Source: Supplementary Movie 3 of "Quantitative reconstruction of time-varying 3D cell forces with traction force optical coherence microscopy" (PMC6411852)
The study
The authors develop a label-free method that images single NIH-3T3 fibroblasts in Matrigel containing 1 µm polystyrene beads, tracks the beads, and computes the forces each cell exerts on the gel.

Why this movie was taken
It is the time-lapse version of the traction reconstructions for three example cells (panels a–c: Cells 1–3, separate experiments). These are computed 3D renderings, not raw images. Each surface is a mesh from automated segmentation, remade at every time point; fine extensions can be lost. Surface colour is traction magnitude (blue 0 to red 2 kPa). Black arrows are measured bead displacements relative to bead positions at the last time point, which is assumed force-free, so displacement there is zero by definition. Each time point was solved independently; noise can cause fluctuations. Axes are in µm. Frames are 5 min apart over 3 h (clock in h:min). Cytochalasin D, a contractility inhibitor (final 1 µM), was added just after 0:30; a label gives its absence or presence.

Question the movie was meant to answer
How are tractions distributed over each cell's surface, and how do they and the bead displacements vary over time, before and after the inhibitor?

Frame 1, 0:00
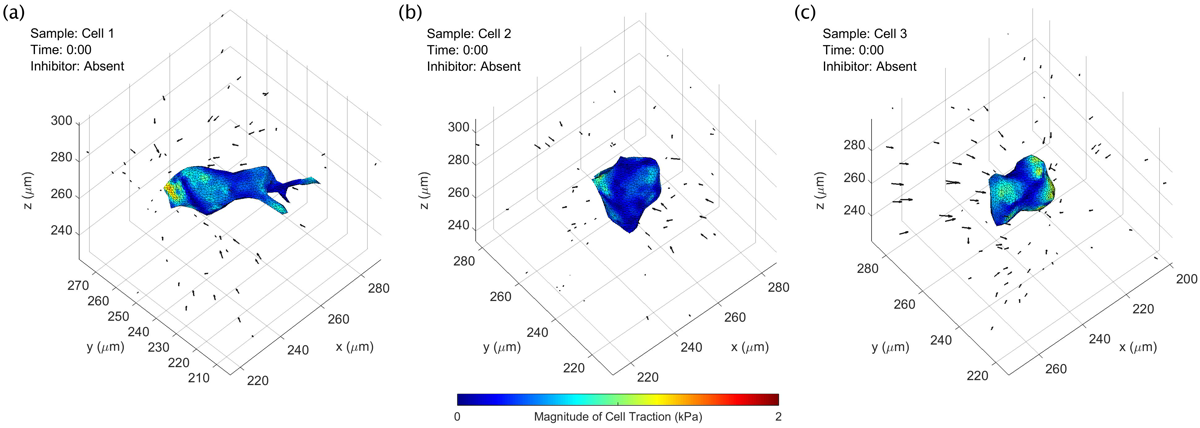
Each NIH-3T3 fibroblast here is a small contractile machine embedded in Matrigel, a soft gel rich in laminin and collagen IV. In fibroblasts generally, myosin II pulls on actin filaments, and integrin adhesions pass that tension to the matrix, most strongly where bundles end at protrusions. The gel deforms and the beads report it. Cytochalasin D, which caps actin filament ends and disrupts the network, will test how much of this pull depends on intact actin.

The inhibitor is still absent, and all three cells are already under tension. Cell 1 is polarised: its blunt end carries the highest traction, roughly 1.3–1.5 kPa, while its branched extensions pull more moderately and much of its body is weak. Cell 2 is compact and weaker, with about 0.8–1 kPa along one edge and a broader patch near 0.6 kPa on its upper face. Cell 3 concentrates about 1 kPa on its lobes, leaving the saddle between them nearly unloaded, which suggests tension strung between separate adhesive regions. Many beads around Cell 3 are displaced toward it, as expected for contraction. The pattern is lopsided, though. Uneven matrix or a neighbouring cell may contribute; drift of the whole gel is less likely, because the paper's wider displacement maps show movement dying away with distance from the cell. All displacements assume the final state is relaxed.

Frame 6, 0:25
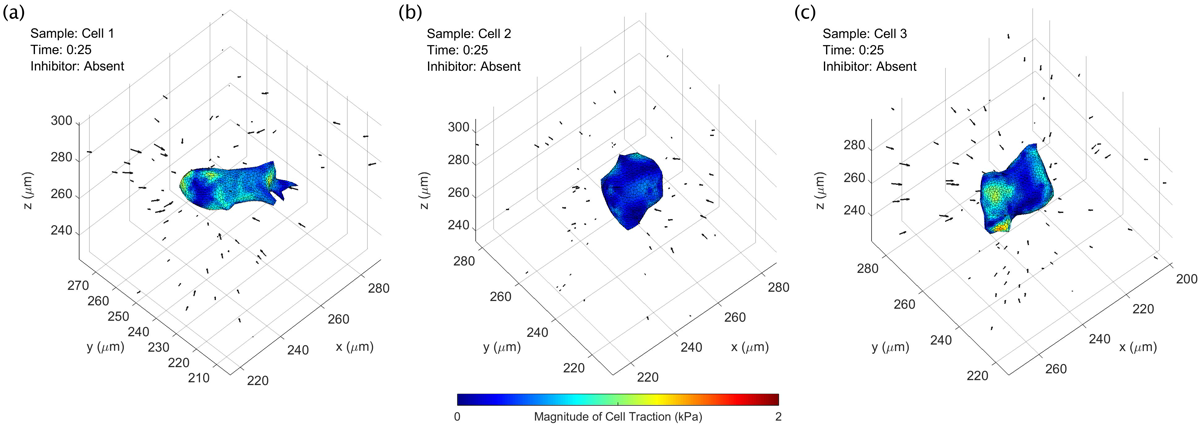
With no drug yet, all three fibroblasts are remodelling, so the baseline for the inhibitor is not steady. Cell 1 is contracting along its axis: its branched extensions shorten progressively until 0:20, with a slight rebound by 0:25, and its blunt end recedes and rounds. Beads are drawn further toward the cell beyond both ends, strongly at the blunt end and more modestly at the branched end. Both ends are therefore probably gripping and reeling in matrix, and the shorter extensions do not mean that their adhesions let go. Some of the tip loss could be missed segmentation. The blunt-end hotspot rises and falls between time points, so its individual peaks are not reliable, though the end stays loaded throughout.

Cell 2's loaded edge weakens within 5 min, suggesting a small adhesion that released, or noise, but a patch of about 0.5–0.7 kPa stays on its upper face. Cell 3's upper lobe is drawn out to a point at 0:20–0:25. By 0:25 its traction has shifted off the far lobe onto the near one and a newly resolved lower protrusion, at about 1.4 kPa. This may be a new adhesion, but one time point cannot establish that. The longest bead displacements around Cell 3 shrink by roughly a sixth, so its pull is already rearranging without the drug.

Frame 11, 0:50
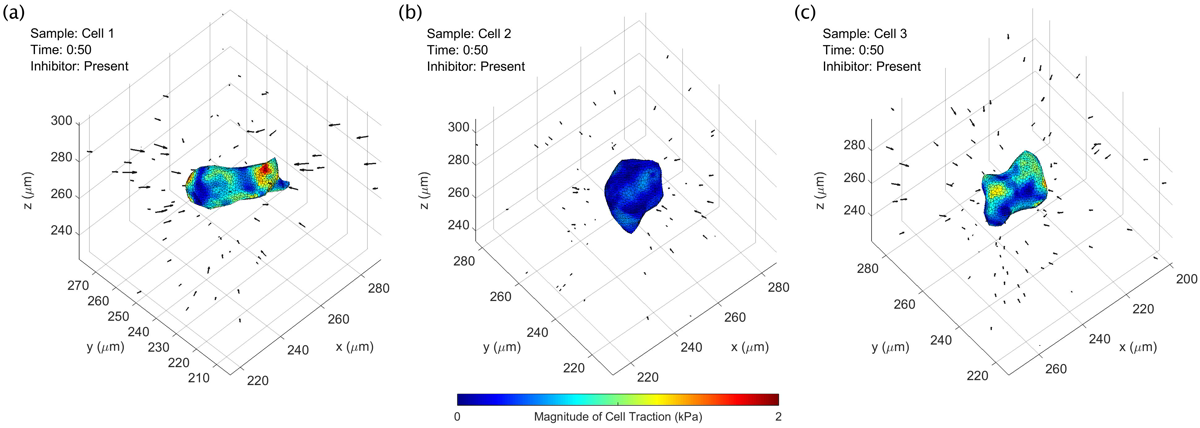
Twenty minutes into cytochalasin D, none of the three fibroblasts has clearly relaxed, and Cell 1 pulls harder than before. Its branched end becomes strongly loaded from 0:35, reaching about 1.8 kPa at 0:50, and its mid-body also carries more. The extensions are missing from the surface at 0:35, which may exaggerate that first jump, but the load remains once they return at 0:40. Beads beyond both ends are drawn further toward the cell, as expected of a cell contracting along its axis, so the rise is unlikely to be only noise or a changed mesh.

The drug probably did not start this rise. Bead displacements around Cell 1 had already been climbing steadily up to 0:30, and they now climb more slowly, so the likeliest reading is that its earlier contraction continues while the drug diffuses in or takes effect. A transient in which myosin gathers a partly disrupted network could add to it.

Cell 2 keeps its weak upper-face patch, near 0.5 kPa. Cell 3's lower protrusion and its hotspot had both vanished by 0:30, so a brief adhesion and intermittent segmentation are equally possible. Its two lobes remain loaded across a weaker saddle, and the far lobe is reloaded to about 1 kPa.

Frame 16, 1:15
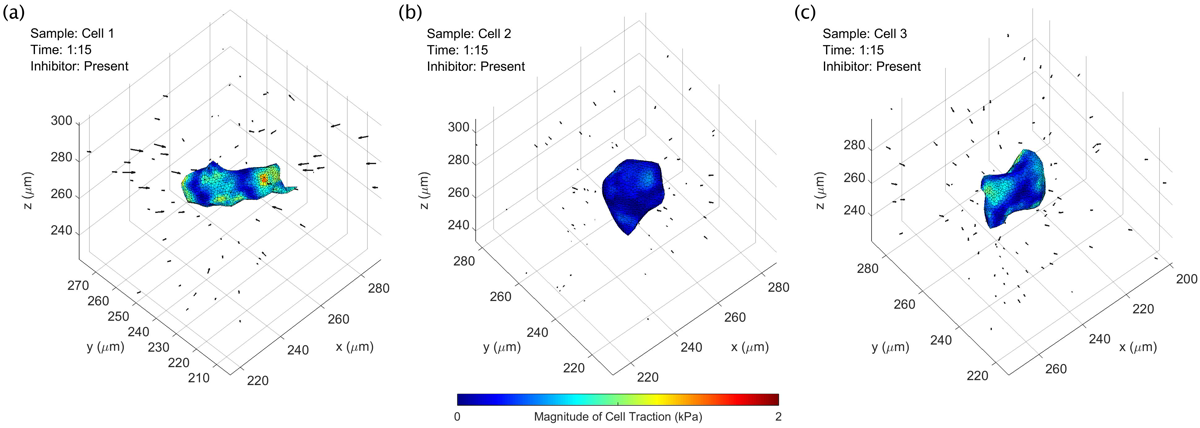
Between 1:00 and 1:15, about half an hour or more into cytochalasin D, all three fibroblasts begin to let go of the gel. The surrounding beads tell this most plainly: displacements drop by roughly a quarter around Cells 1 and 3 and by about a third around Cell 2, starting near 1:00 in Cells 2 and 3 and from about 1:10 in Cell 1. The cells come from separate experiments, so a shared onset favours a real drug effect, probably the actin network coupling myosin to adhesions breaking down.

Traction follows less smoothly. By 1:15 no region of Cell 3 exceeds roughly 1 kPa. From 1:00 to 1:10 its lower protrusion is present again, carrying about 1.4–1.8 kPa while the far lobe unloads; by 1:15 the protrusion is gone and the far lobe stays near 0.6 kPa. The hotspot appears whenever the mesh includes the protrusion, as at 0:25, so a thin, real extension may be captured only intermittently, with the solver redistributing force.

Cell 1's branched end eases only modestly, to about 1.5 kPa, and its beads are still clearly drawn inward, so it remains the strongest puller. Cell 2 keeps a patch near 0.5 kPa even as its beads relax.

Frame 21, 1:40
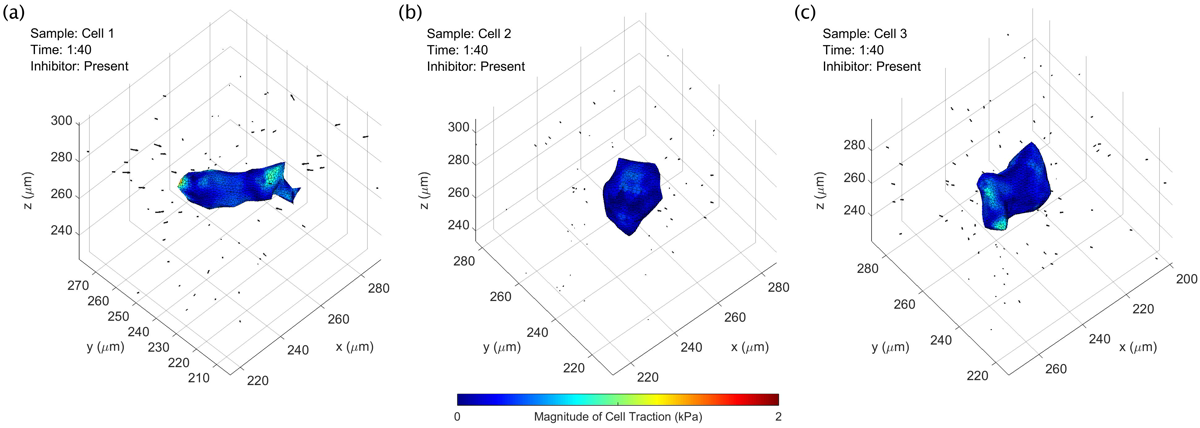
All three fibroblasts are now relaxing, about seventy minutes into cytochalasin D, and Cell 1's traction catches up with the release its beads began to show. It falls at both ends, mostly between 1:20 and 1:30, leaving about 0.9–1 kPa at the branched end and in a small patch at the blunt tip, while its mid-body drops well below that. Beads beyond both ends move back toward their reference positions, so the gel is probably recoiling as actin stops transmitting myosin's pull. The remaining load still sits at opposite ends, suggesting that adhesions persist while the tension between them fades. The cell keeps its elongated, forked shape, so losing force has not meant rounding up.

Cell 3's far lobe is weakly loaded from 1:20 onward, at about 0.4–0.5 kPa. The near lobe and lower protrusion hold out longer, near 1.1 kPa at 1:20, then weaken unevenly as the segmented shape varies. Cell 2 keeps a patch of about 0.4–0.5 kPa on its upper face, but the displacements around it fall by nearly half, so it is letting go too.

Displacements must approach zero at the final reference, so slow gel drift could contribute; Cell 1's inward-directed pattern favours genuine relaxation.

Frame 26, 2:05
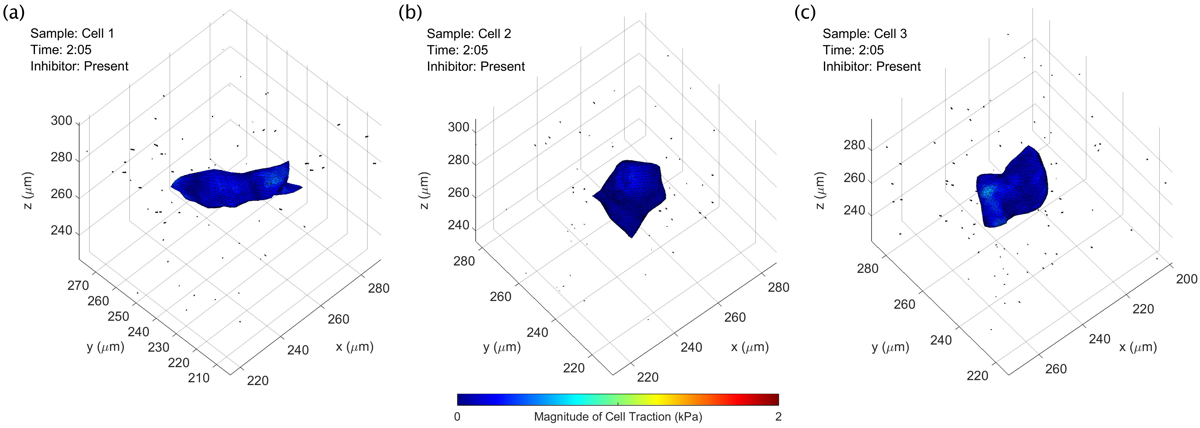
About an hour and a half into cytochalasin D, all three fibroblasts have lost most of their measurable pull. Cell 1's two ends fade together: the blunt end still carries about 0.6 kPa at 1:50 and reaches background only around 2:00–2:05, while the branched end stays slightly stronger and holds roughly 0.4 kPa at 2:05. Its beads, especially along the cell's axis, move further back toward their reference positions, consistent with the gel recoiling elastically. Yet the cell stays elongated and forked, so its shape no longer depends on strong contraction; remaining adhesions, microtubules and the surrounding gel probably hold it. In flat culture, fibroblasts given the related drug cytochalasin B round up within 30 min (PMC4847871), which makes support from the gel plausible here.

Cell 3's lower protrusion fades unevenly, flickering between background and about 0.5 kPa. Its near lobe keeps a similarly flickering patch of about 0.3–0.6 kPa, perhaps a last adhesion still under tension or solver noise.

Cell 2's upper-face patch, the last of its pull, sinks into background by 2:00. The cell shows a pointed side extension at 2:05 without added traction. Seen once, it may be segmentation rather than growth. Any tension persisting to the final reference would be invisible here.

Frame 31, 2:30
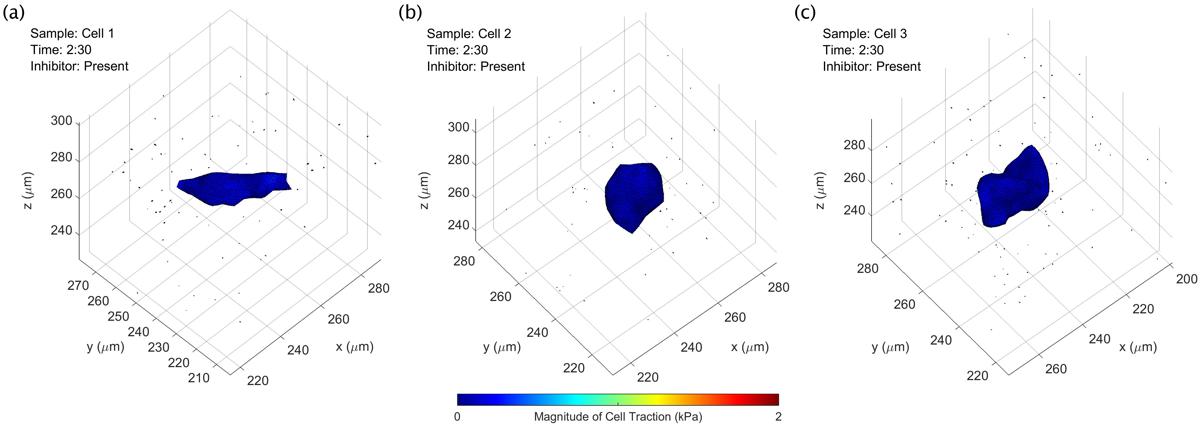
Two hours into cytochalasin D, the fibroblasts are close to mechanically silent. Cell 1's last loaded region, its branched end, weakens from roughly 0.4 kPa to about 0.2 kPa, and its surrounding beads lie nearer their reference positions. Its fork persists through 2:20, then is sharply shortened by 2:25, while the body remains elongated. The main body becomes thinner in the same step, and its outline at 2:30 is virtually unchanged from 2:25, so the two time points are hardly independent views. Thin extensions dropping out of the segmentation explain this better than retraction, although tips losing their actin cores could also pull back.

Cell 3's near lobe fades unevenly. A small lower protrusion returns at 2:15 with about 0.4 kPa, and by 2:20 the whole surface is nearly uniform and weak. Any remaining adhesions there now transmit little measurable tension.

Cell 2's pointed extension is gone by 2:10, favouring segmentation over growth. The slow final decay suits a failing actin network, but the approaching zero reference guarantees part of it.

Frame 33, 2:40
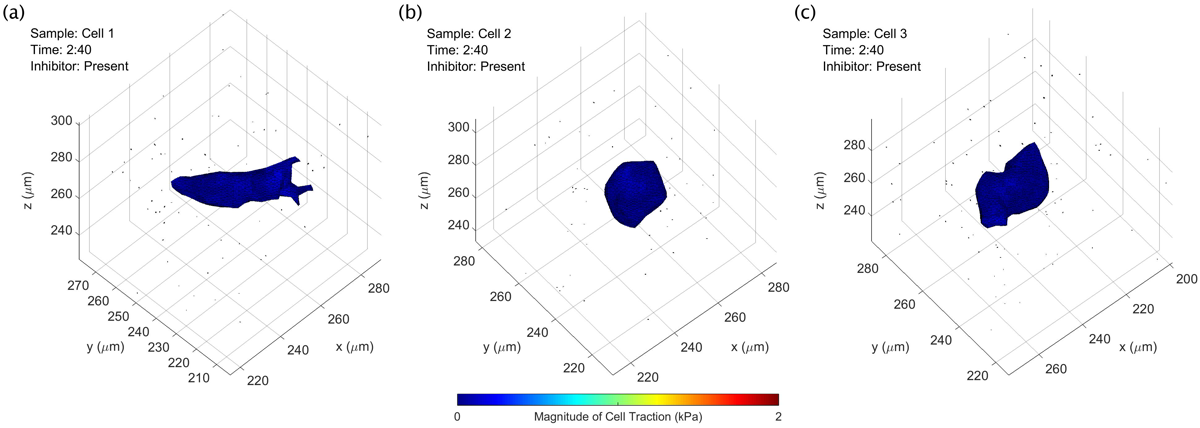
Just over two hours into cytochalasin D, Cell 1 still has its branched end but barely pulls with it. The fork missing at 2:30 returns by 2:35, and at 2:40 it shows an upper arm and a lower one split into small tips. Regrowing several branches within ten minutes is unlikely while the drug blocks actin filament growth, so the earlier shortening was probably thin extensions lost from the segmentation.

The recovered tips carry no hotspot, and the faint load of about 0.2 kPa near the branched end fades to about 0.1 kPa, hardly above background. Cell 1 has therefore probably kept its arms in place, held by the surrounding gel, residual adhesions or microtubules, after losing the tension that ran through them.

Cells 2 and 3 stay near zero, with only mesh-scale changes in outline. With the zero reference 20 minutes away, such low values cannot show whether a little resting tension remains.

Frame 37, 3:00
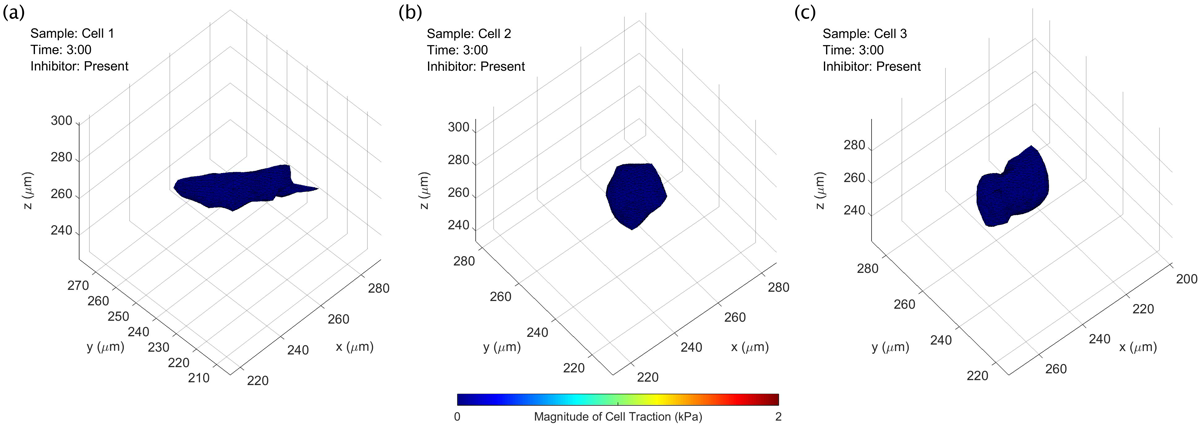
The three fibroblasts end the movie with no measurable pull, but the zero at 3:00 is imposed by the reference, so the informative part is the approach to it. Through 2:55, traction on Cell 1 is below about 0.1 kPa even at its branched end and bead displacements keep shrinking, so little force remains to be lost. Any tension that survives cytochalasin D is subtracted away.

Cell 1 stays elongated and keeps its lower arm throughout. That arm's side tip vanishes at 2:50, returns at 2:55 and is gone again at 3:00, which fits intermittent segmentation better than growth and retraction. The upper arm looks blunter, perhaps slightly retracted. Cells 2 and 3 broadly keep their shapes.

Over the whole movie, the gel around all three cells began its main release at 1:00–1:10, about half an hour after the drug arrived. Cell 1 had been tightening since before the drug, and Cell 2, the weakest, had already been slowly loosening. A shared onset in separate experiments fits actin-dependent contraction, although no untreated control is shown.

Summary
A fibroblast in Matrigel pulls on the gel by myosin acting on actin, with adhesions passing tension to the matrix. Before the drug (0:00–0:30), Cell 1 pulled from its blunt end and more moderately from its branched extensions, which shortened, and beads beyond both ends were drawn steadily inward. Cell 3 pulled through separate lobes. Cell 2 lost its loaded edge within 5 min but kept a patch near 0.5 kPa. After cytochalasin D was added just after 0:30, Cell 1's branched end strengthened to about 1.8 kPa at 0:50, continuing a rise in gel displacement that had begun before the drug.

The gel around all three cells began its main release at 1:00–1:10. Cell 1's traction fell most between 1:20 and 1:30, to about 0.9–1 kPa at its ends by 1:40. Cell 2's patch was gone by 2:00, and by 2:30 all three were nearly silent. Failing actin probably uncoupled myosin from the adhesions, letting the gel recoil. Cell 1 stayed elongated, and Cell 3 stayed lobed. The zero at 3:00 is imposed.

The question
Partly answered. Tractions were patchy: strongest at opposite ends of Cell 1, with moderate patches along its body, and on the lobes and protrusion of Cell 3, weak across its saddle, and low over most of Cell 2 (0:00, 0:50). Patches shifted within 5–10 min, some probably through solver noise or segmentation. Bead displacements around Cell 1 grew until about 0:55–1:05, mostly before the drug, pointing toward the cell, then shrank with traction. Cell 3's also shrank, but their early pattern was lopsided and the longest ones shortened before the drug. Cell 2's shrank slowly at first, then faster from 1:00.

The fall after the drug is clear in Cells 1 and 3 and visible in Cell 2. A shared onset in separate experiments supports the drug as its cause, but there is no untreated control and the final state is assumed force-free.

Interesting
1. Drug and release are separated by about 30–40 min, and Cell 1 stays at its peak through most of that gap. Slow entry into the gel, or adhesions and actin bundles that fail gradually, could explain the delay. The shared timing is fairly certain, its cause is not. Test: vehicle controls, several doses, and live actin and myosin markers in many cells.

2. Cell 1 keeps its shape without measurable pull, and its blunt end, drawn in by 0:50, sits further out by 1:40. The recoiling gel may stretch the cell back through surviving adhesions, with microtubules helping to hold its shape. Moderately sure of the shape, unsure of the mechanism because segmentation varies. Test: label membrane and adhesions, add nocodazole, or block integrins.

3. Cell 3's regions unload at different times: the far lobe is down to about 0.5 kPa by 1:20, when the near lobe and lower protrusion still carry about 1.1 kPa. Local actin or adhesions may differ in stability. Low confidence, since the solver can redistribute force when the protrusion enters the mesh. Test: image paxillin and actin alongside traction, and use lysed cells as the force-free reference.

